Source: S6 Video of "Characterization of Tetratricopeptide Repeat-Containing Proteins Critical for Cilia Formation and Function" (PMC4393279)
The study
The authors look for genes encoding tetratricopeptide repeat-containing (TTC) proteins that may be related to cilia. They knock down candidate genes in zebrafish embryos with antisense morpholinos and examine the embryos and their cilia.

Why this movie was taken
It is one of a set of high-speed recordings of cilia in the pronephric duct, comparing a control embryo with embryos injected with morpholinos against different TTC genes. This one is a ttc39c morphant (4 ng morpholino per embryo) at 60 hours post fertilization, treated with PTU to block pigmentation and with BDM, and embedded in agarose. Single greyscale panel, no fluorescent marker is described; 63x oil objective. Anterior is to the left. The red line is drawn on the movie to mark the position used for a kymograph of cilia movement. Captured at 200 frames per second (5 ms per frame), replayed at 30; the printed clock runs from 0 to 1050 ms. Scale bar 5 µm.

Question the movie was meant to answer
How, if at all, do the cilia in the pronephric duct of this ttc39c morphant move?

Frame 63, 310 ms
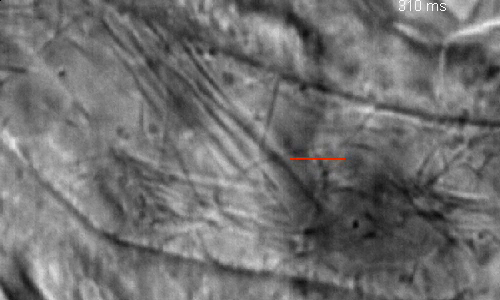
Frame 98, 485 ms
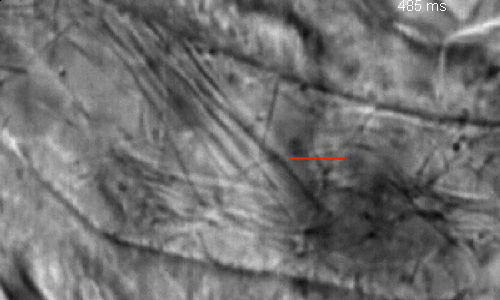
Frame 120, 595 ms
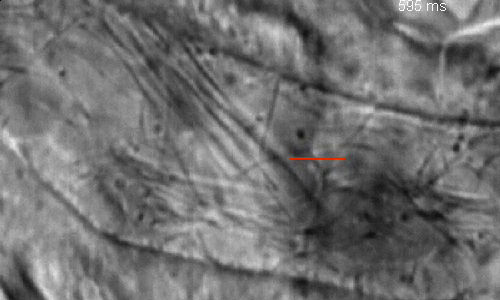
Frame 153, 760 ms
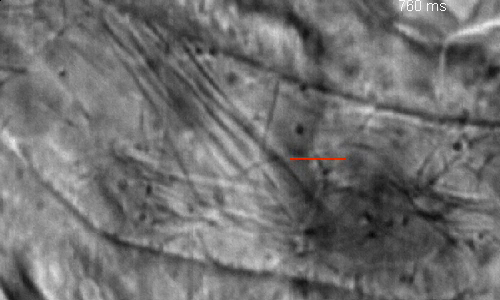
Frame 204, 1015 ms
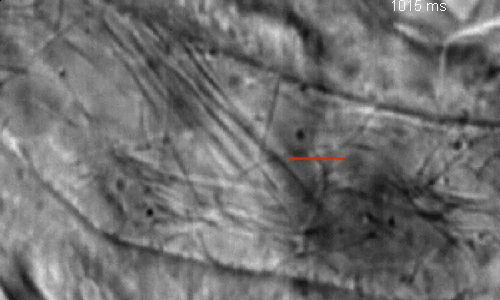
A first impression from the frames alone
A rarely moving filament makes two stereotyped sweeps and a smaller earlier shift, roughly 300-380 ms apart. Seen: a half-micron shift near 215-250 ms, then two large sweeps at about 515-575 and 895-970 ms along similar paths, with a slower outward phase and faster return. Onsets are about 300 and 380 ms apart and the excursions after the first are larger. Thermal wobble should not repeat a large path this closely. Inference: a slow or intermittently firing axoneme with long rests. An alternative is a residual periodic push: zebrafish hearts at this age typically beat at about 2-3 Hz, and incomplete BDM arrest could give similar spacing, although the walls do not move with the sweeps. Three events cannot establish a rhythm.

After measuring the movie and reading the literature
A nearly still cilium fires single strokes
In one fish embryo with one gene knocked down, one kidney-duct cilium that is still most of the time makes two almost identical single strokes about 0.38 seconds apart, and in both of them the movement travels along the cilium.

What could not be tested comes first. The filament's attachment is out of focus, there is no dead-cilium comparison and no second ttc39c movie. Active force, rhythm and cause therefore stay inferences about one cilium in one embryo.

Control pronephric cilia in this study beat at about 42 Hz. In this ttc39c morphant most hang still. One anterior filament is still most of the time, yet makes two sweeps, 385 ms apart at mid-filament. A detector given no event times returns three active runs: frames 42-48, 101-119 and 177-196. The field moves by at most half a pixel while the filament moves 15-20. The second sweep retraces the first: matches of 0.63-0.79, against 0.18-0.48 with rest frames, in nearly the same order.

The first, smaller event needs another reading. Until frame 44 the filament holds a shape matching the late part of both sweeps, then passes through their return shapes. It is best read as a late-stroke hold finishing its return, not a weaker sweep.

In 2 of 2 sweeps, outward and return phases both travel from lower right to upper left at about 270-490 um/s. That is what an active bend would do, and I put an intermittently firing axoneme at 0.65. Some data pull the other way. Motion begins at the hidden end, and slight motion lies just beyond it (about 3 SD). Six of 21 positions were too weak to time in sweep 1. The 29 Hz shaking that suggests a free upper-left end appears in one of three rest windows. A hidden slow pusher remains possible, about 0.23.

Heartbeat is unlikely: no 2-3.5 Hz wall motion; the only common wall offset, about 0.1 px, occurs in sweep 2 alone. The visible neighbour keeps beating; it is slowest, 28.7 Hz, around the start of sweep 2 but not sweep 1.

Among five other movies, one ttc9c cilium rests between bursts; the control never rests; a ttc36 position change seen by eye was not detected. Rests between movements are thus not unique to ttc39c, and BDM was used for all.

The paper plots another cilium in Fig 4E and reports no intermittent class in 4F; S1 and S3 Figs show no cilia. The nearest paper opened, PMC6008050, already names an irregular class between beating and immotile in fish mutants. What is left is a timed, well-resolved example: a new case of a known kind.

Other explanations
Hidden pusher (out-of-focus cilium or object at the lower right), about 0.23. For: motion starts at that hidden end; weak extra motion just beyond it (3.1, 2.8 SD) and at the vertical filament in sweep 1 (2.5 SD, 1.0 in sweep 2). Against: the excursion travels without obvious fading in both phases; by inference a dead fibre this short would straighten within a few ms. A slow pusher could still set the delay, so it is not excluded.
Visible beating neighbour, about 0.05. For: it jogs the upper-left end, and its beat rate is lowest in the window holding the onset of sweep 2 (28.7 Hz, frames 170-184; overall windows 28.7-32.6). Against: 32.3 Hz at sweep 1; its amplitude is steady; the sweep begins at the far end.
Heartbeat or tissue motion, about 0.02. For: a common sideways offset of about 0.07-0.14 px in four of five windows in sweep 2. Against: no such common offset in sweep 1, no more than 1% of power at 2-3.5 Hz, and a sweep of 15-20 px.
Flow or thermal wobble, about 0.03. For: one nearby particle moves about 1 SD more. Against: no concerted jump of the others; rest frames do not match the sweep path.
Two filaments changing focus, about 0.02. For: the far part fades between events. Against: one continuous trace at 5 ms steps.

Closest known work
Nearest opened: PMC6008050 (passages). Zebrafish dynein-assembly mutants; Kupffer's vesicle cilia sorted by kymograph as rotating, irregular or immotile. Same: an irregular class between beating and dead. Differs: another organ and gene set; no isolated strokes or travel speed described in the passages read. What is left as new: one pronephric cilium, two timed single strokes with travel measured, and one late-stroke hold.
PMC3771994 (opened): bbs1 and nphp7.2 morphants, pronephric cilia with reduced and abnormal beating. Same organ and approach, BDM used; no single-stroke timing in the passages read.
PMC3641089 (passages): dyx1c1 morphants lose dynein arms; no single-cilium motion found.
PMC9270974 (word search only): daw1; no match for intermittent, pause or twitch. PMC9633640 (passages): cfap20; nothing comparable found.
Abstract only, not opened: PMC5349678 (slow-jerky swimming in oda3), PMC7005269 (paralysed mutants beating under pressure). Clinical high-speed video papers appeared in search and were not opened, so an equivalent description there is possible.

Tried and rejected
Ridge tracing failed beyond about 5 um and at sweep peaks. First slope fit failed numerically, redone. Neighbour phase at onsets scattered (0.47, 0.28; 0.19 at the shift): three events cannot test locking. Traces of S4, S5 and control in a check were unreliable (control gave a wrong 76 Hz); replaced by motion energy, which finds the S6 events and the always-moving control, supports bursts in S4 and finds nothing in S5. The S4 ridge trace failed again. My earlier count of two similar movies is withdrawn to one.

